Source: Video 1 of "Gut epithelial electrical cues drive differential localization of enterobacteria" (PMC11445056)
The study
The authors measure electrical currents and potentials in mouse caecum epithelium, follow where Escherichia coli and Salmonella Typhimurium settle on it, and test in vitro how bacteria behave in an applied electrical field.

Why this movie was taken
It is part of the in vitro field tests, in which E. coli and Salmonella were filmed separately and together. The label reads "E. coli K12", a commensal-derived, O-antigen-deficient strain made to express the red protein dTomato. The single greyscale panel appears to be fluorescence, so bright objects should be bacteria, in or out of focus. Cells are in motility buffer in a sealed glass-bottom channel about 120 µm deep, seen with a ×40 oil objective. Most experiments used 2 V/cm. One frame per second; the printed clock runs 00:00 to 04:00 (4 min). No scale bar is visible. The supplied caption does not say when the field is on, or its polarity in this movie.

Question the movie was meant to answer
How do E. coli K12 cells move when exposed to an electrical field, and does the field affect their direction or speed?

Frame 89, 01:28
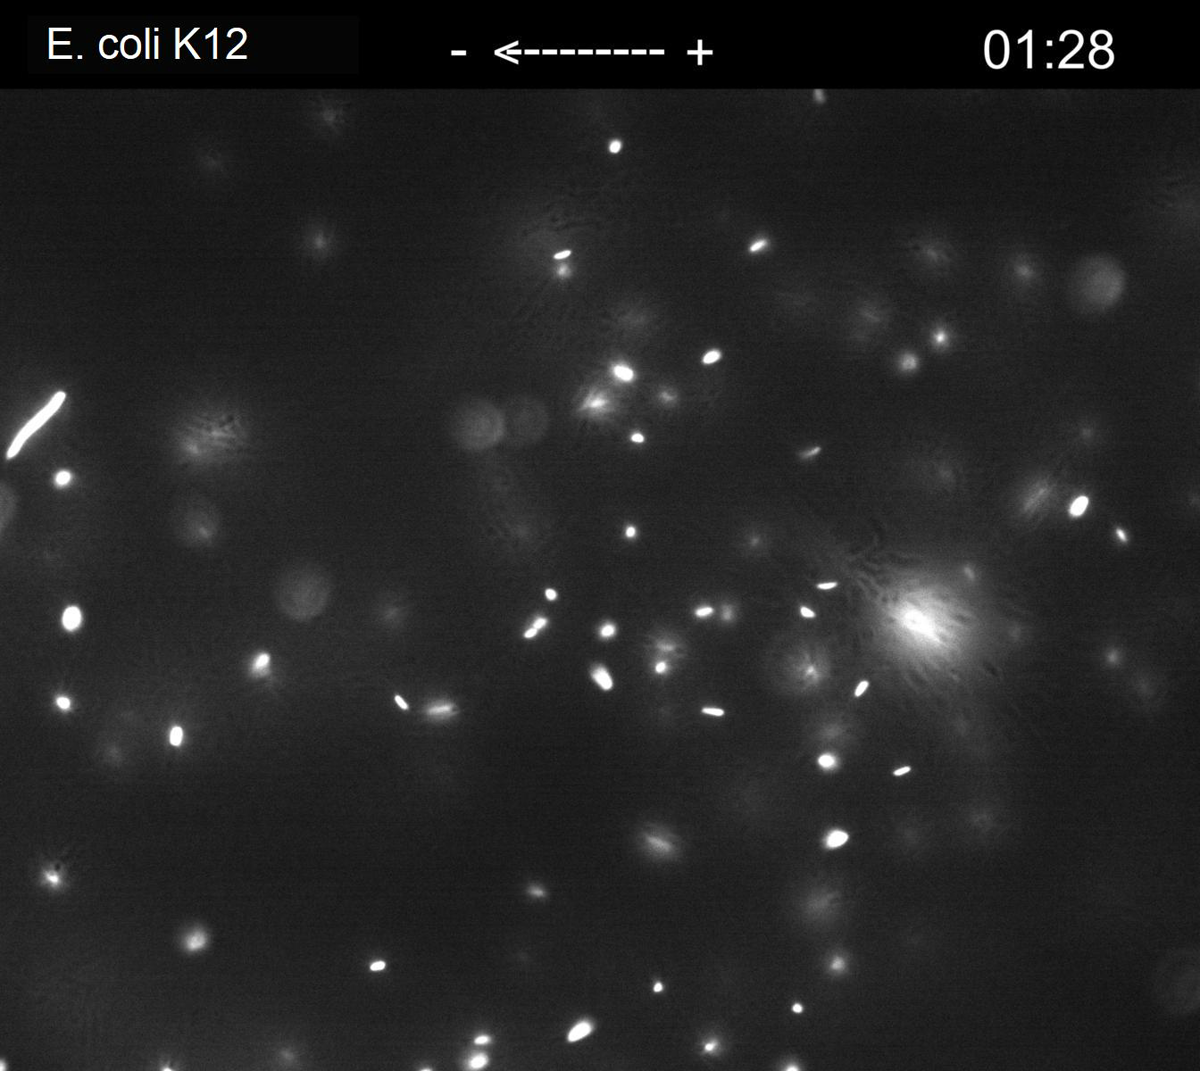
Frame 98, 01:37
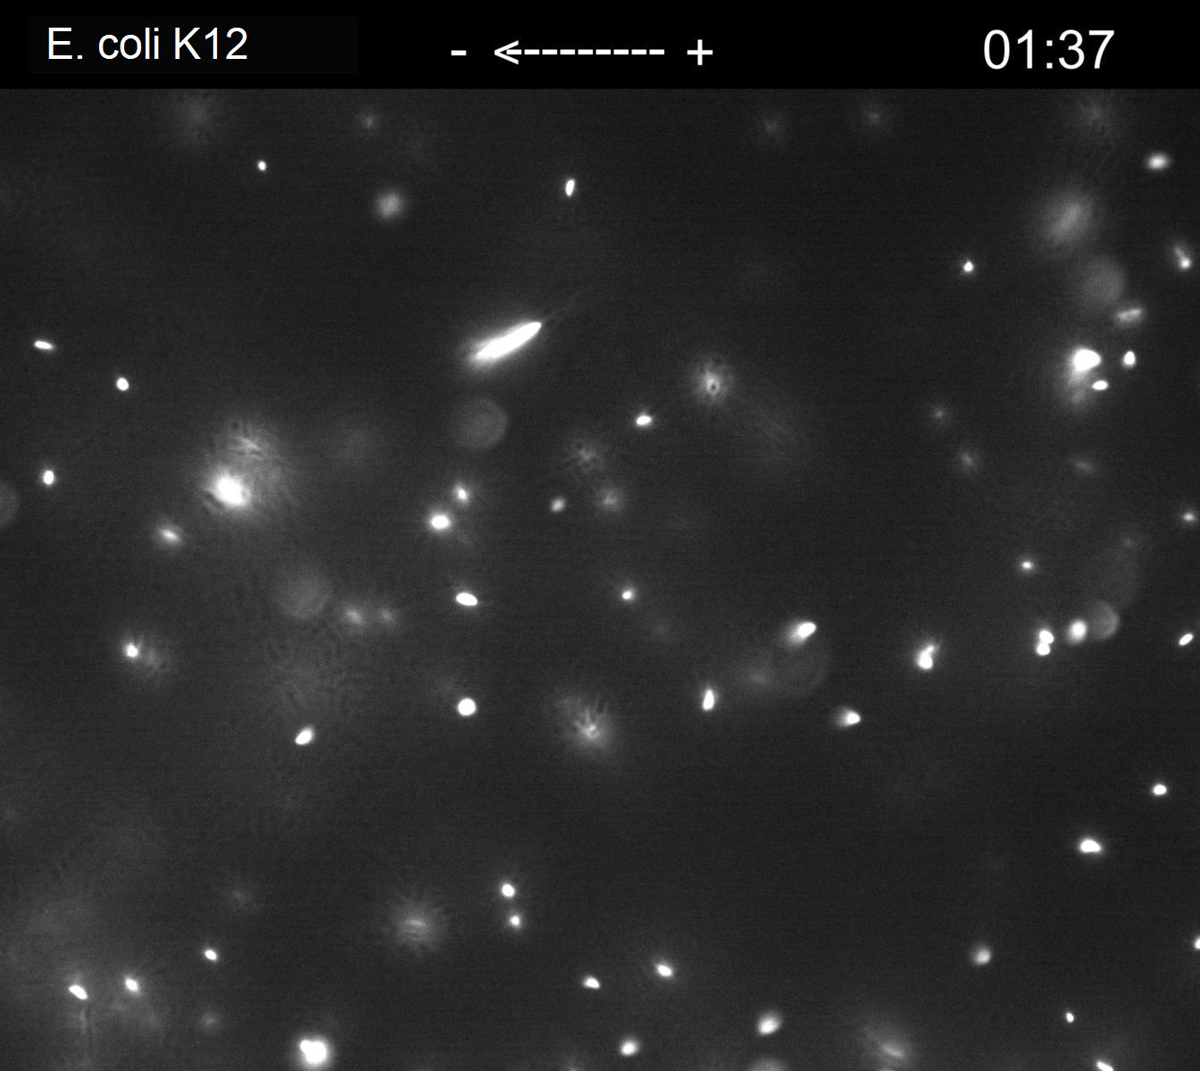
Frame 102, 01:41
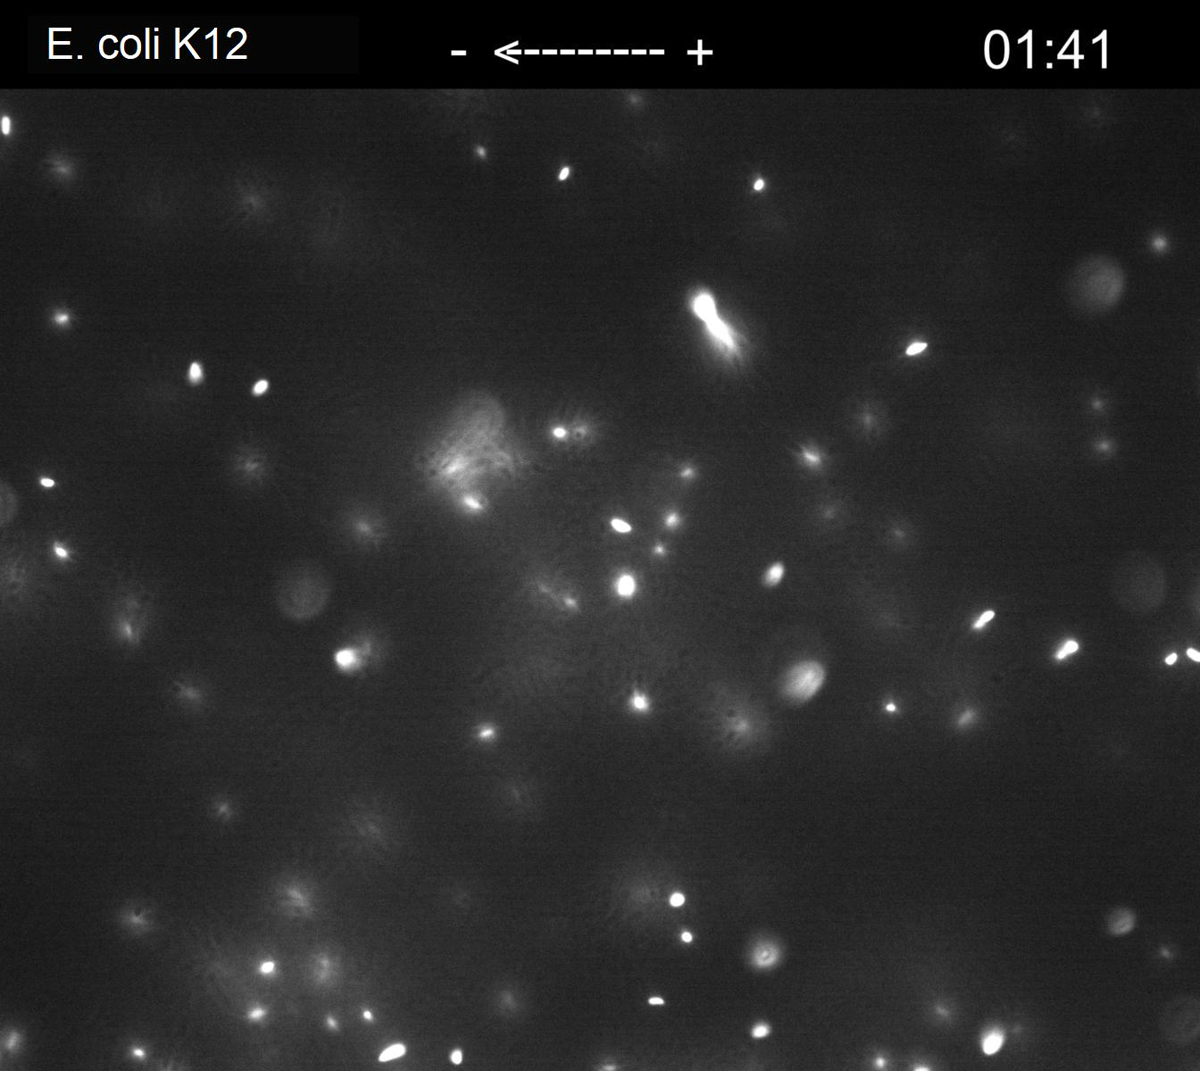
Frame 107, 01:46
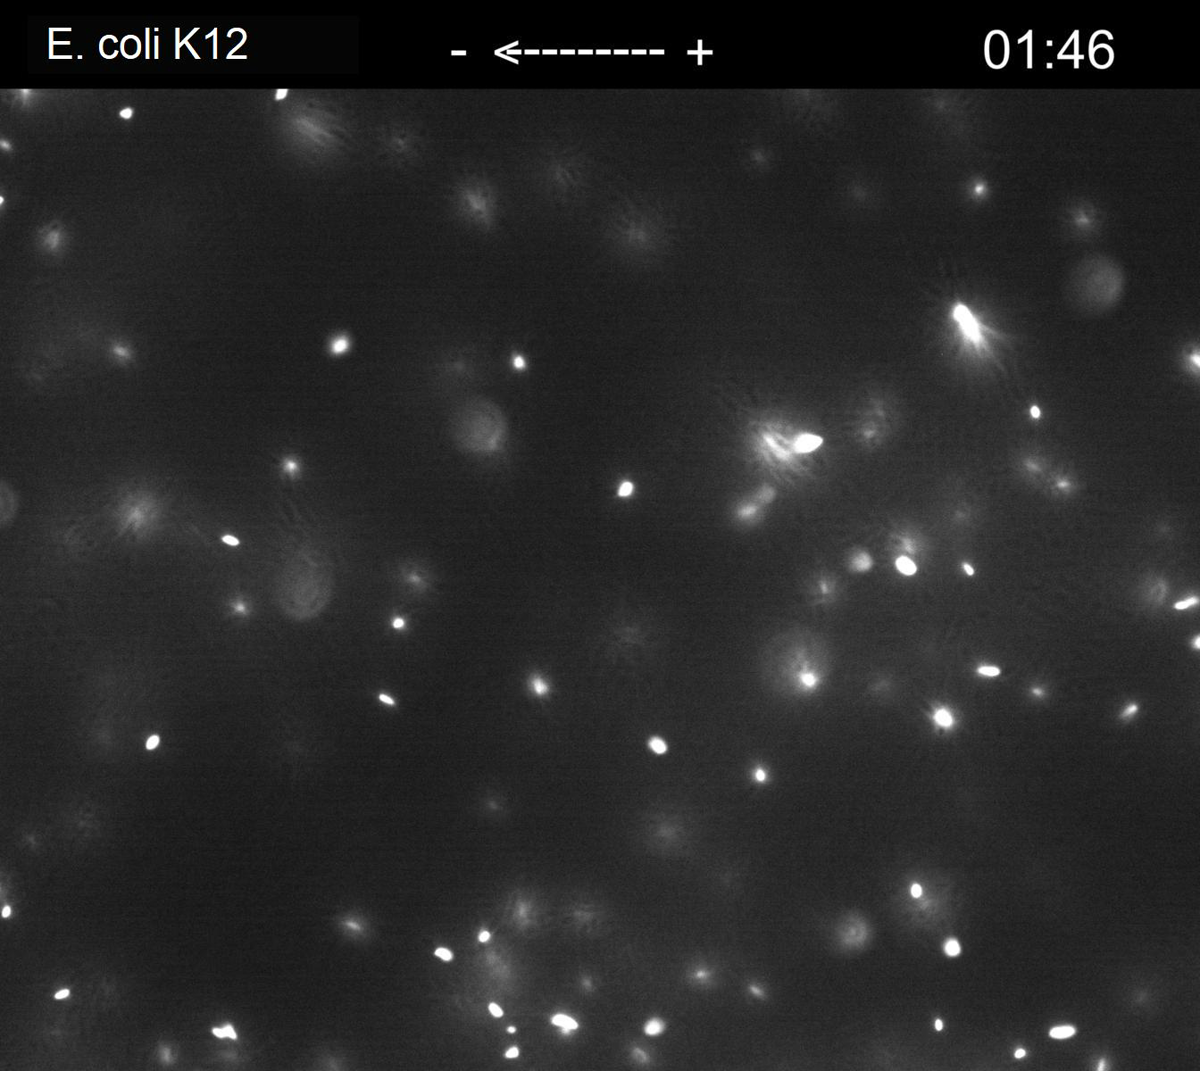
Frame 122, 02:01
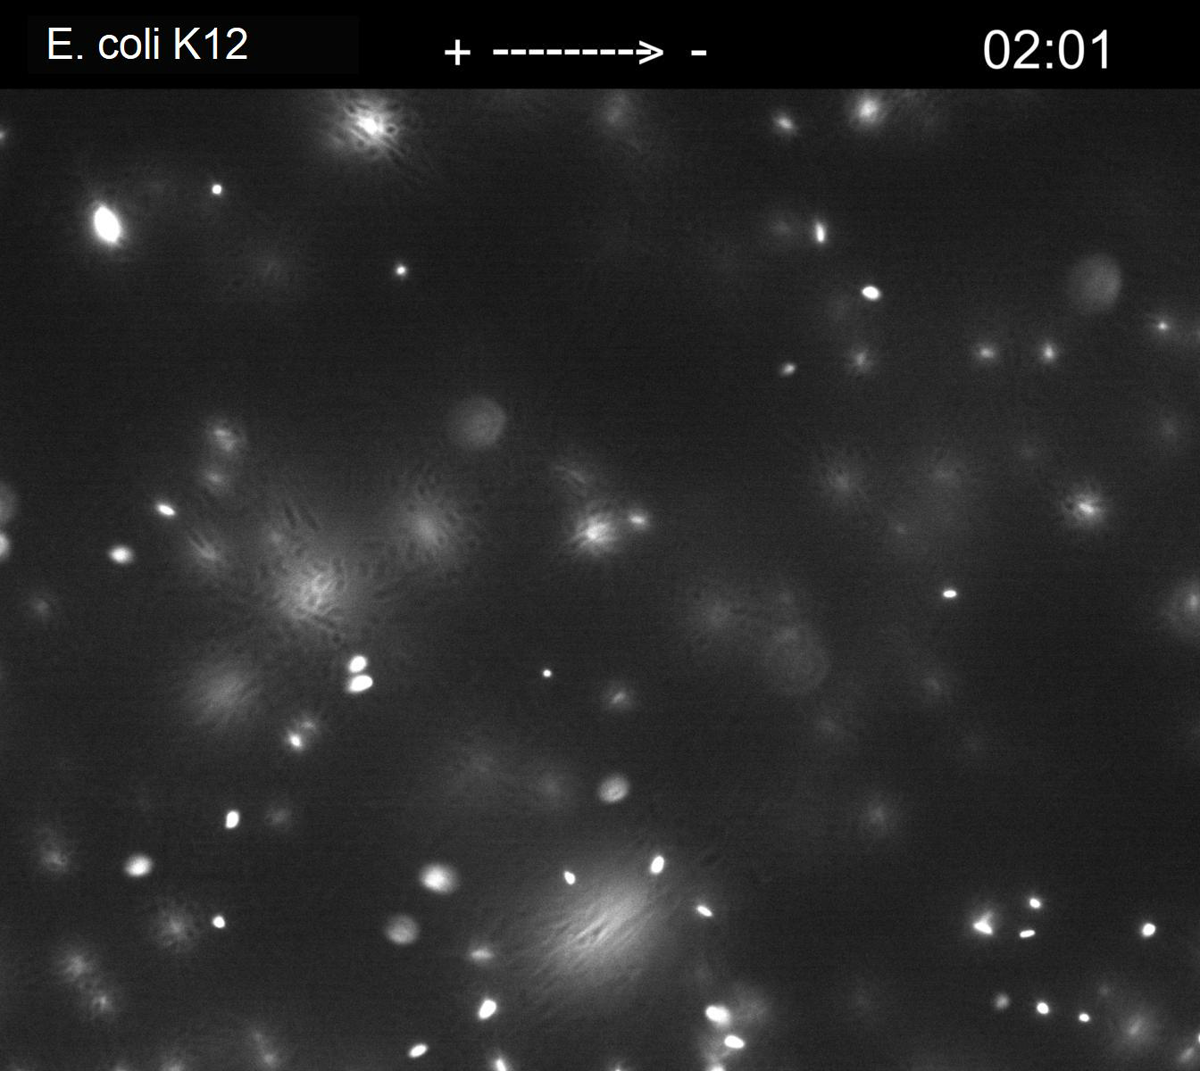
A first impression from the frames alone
The same fluid and cells seem to come back after the polarity flip, so the movie is an unplanned echo experiment. Frames: the filament and the hazy clump below it leave toward the first positive electrode around 01:46-01:50. At 02:17-02:28, about equally long after the turn (near 02:03), a filament with a hazy body below it re-enters at similar heights, and a crowded row along the lower edge reappears with them. Haze is sparse at first, dense in the middle and sparse again at the end. The tapered large body at 03:12-03:46 resembles the original filament of 00:30-01:09 in shape; it lies lower and a few seconds' travel past the old place, as a slightly longer second run would leave it. Inference: objects my notes called new arrivals are probably the same ones returning. If so, the failure to retrace exactly would measure diffusion, swimming and change of depth, separate from field-driven transport. The match is imperfect: filament and clump return with different spacing, so identity is not proved.

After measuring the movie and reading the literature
Reversed field brings bacteria back, but only roughly
When the electric field on these E. coli is flipped, the whole suspension slides back at the same speed and about four of eight large objects that had left the view seem to return, while single-cell arrangements stop matching within about 10 to 20 seconds.

First, what is missing or went against the claim. No killed or paralysed cells were filmed through a reversal in the movies I opened, and depth was not recorded, so the cause is untested. Four of eight large objects that left the view have no one-to-one partner on the return, including the brightest giant; all three that left by frame 99 are missing. The start and end cell patterns do not match, and the tapered body at the end cannot be tied to the original rod. Videos 2 and 3 do not show brightness mirrored at the turn.

What is seen is still an out-and-back journey. E. coli K12 barely travel until the field takes hold. Most objects then slide toward the positive electrode at about 44 px/s, pause for a second at the flip and slide back at the same speed, 2,484 px out and about 2,520 back. Brightness climbs and falls as a mirror image about the turn (r=0.98-0.99), carried by moving bands. Some haze stays behind, so the return is incomplete.

Of the eight large objects, five have a returning object near the predicted place, four counted one-to-one, against 0.76 expected. The tolerances were chosen after seeing the filament's error. The four include the first reader's filament (53 px/s out, 51 back, about 180 px off by this tracker, 150-170 by hand) and clump (20-90 px off). I put their identity at about 75%. Three of three large objects in view at the turn kept place and speed.

For single cells the echo is brief: pattern correlation 0.076 at 2-10 s, marginal at 10-20 s, then lost; coarser structure lasts perhaps 20-35 s. The no-field pattern also fades (0.25, 0.085, 0.044), so ordinary movement explains part of the loss. A short echo is also present in Videos 2 and 3 (2 of 2), so it does not separate Salmonella from E. coli.

Speeds spread from about 18 to 58 px/s, and seven linked cells kept their own speed through the turn. Depth-dependent drift in a sealed channel could do this, but that is inference. Retracing error would then mix depth change, diffusion and swimming, so it does not isolate swimming.

The paper's Fig. 5 plots six-second tracks at one polarity, and Extended Data Fig. 5 shows chamber and current only. It excludes fluid flow because the chamber is sealed, though a sealed chamber can circulate internally (established knowledge). The nearest paper opened, PMC9728977, already treats reversing flow altered by swimming. Return on reversal is what linear electrokinetics predicts: a useful caution rather than a discovery.

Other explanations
(a) Chance arrivals with similar density: for the large-object census the null gives 0.76 matches against 5 (4 one-to-one), but tolerances were post hoc, n is 8 and objects cluster, so about 20-25% for the filament and clump; it cannot be excluded for the end body. (b) Stage or camera motion: rejected; fixed discs stay put while others slide. (c) Lamp, focus or field-induced brightness: under 5%; the rise comes as a slanted front and starts falling well before the field ends. (d) Repeated or reversed footage: rejected; mirrored-time cell patterns differ and frame differences show no duplicates. (e) Active galvanotaxis, cells turning to swim to the new anode: would also return the bulk. Clumps and filaments move with the rest and reversal completes within one or two frames, which favours passive drift, but with no killed-cell control this is undecided (perhaps 20-25% that swimming contributes substantially).

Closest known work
Nearest opened: PMC9728977 (passages): bacteria in time-periodic vortex flow, where displacement by flow 'completely reverses itself in any given cycle' yet swimmer transport is substantially altered; same logic, but vortex flow, V. cholerae, no electric field. What is left as new is only the use of a polarity flip as an out-and-back test on E. coli, with imperfect return. PMC11445056 (opened): same movie, does not ask whether the same cells return. Not opened, seen as search text only: PMC12423648 (dispersion of active suspensions in oscillating channel flow), PMC6187532 (electrophoresis and electro-osmosis linear in field, so reversal is expected), PMC6775156 (E. coli on magnetic beads in switched electro-osmotic flow). Five searches of open papers are a weak test of novelty.

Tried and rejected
Checks returned no output (cause not shown) and were rerun smaller. Frame-pair matching: clear only under about 17 s. High-passed kymograph mirror test: wrong centre wins. Track matching: wide tolerances, only 7 cells linked across the turn. Second echo measure on Video 1: 0.232 at 2-8 s, 0.053 at 8-15 s (background maximum 0.038), at or below the background maximum at 15-60 s. Start-end match: none. Other movies: Video 2 echo 0.144 at 2-8 s, 0.032 at 8-15 s (0.016), background at 15-40 s, 0.013 against 0.008 at 40-60 s. Video 3 at 25-40 s is slightly above background (red 0.024 against 0.017; green 0.031 against 0.019), which speaks against a clean loss by 15 s there; red was first run at the green velocity. Brightness mirroring in Videos 2 and 3: not centred on the turn; in Video 2 the rise is small (84-90), with no clear front.

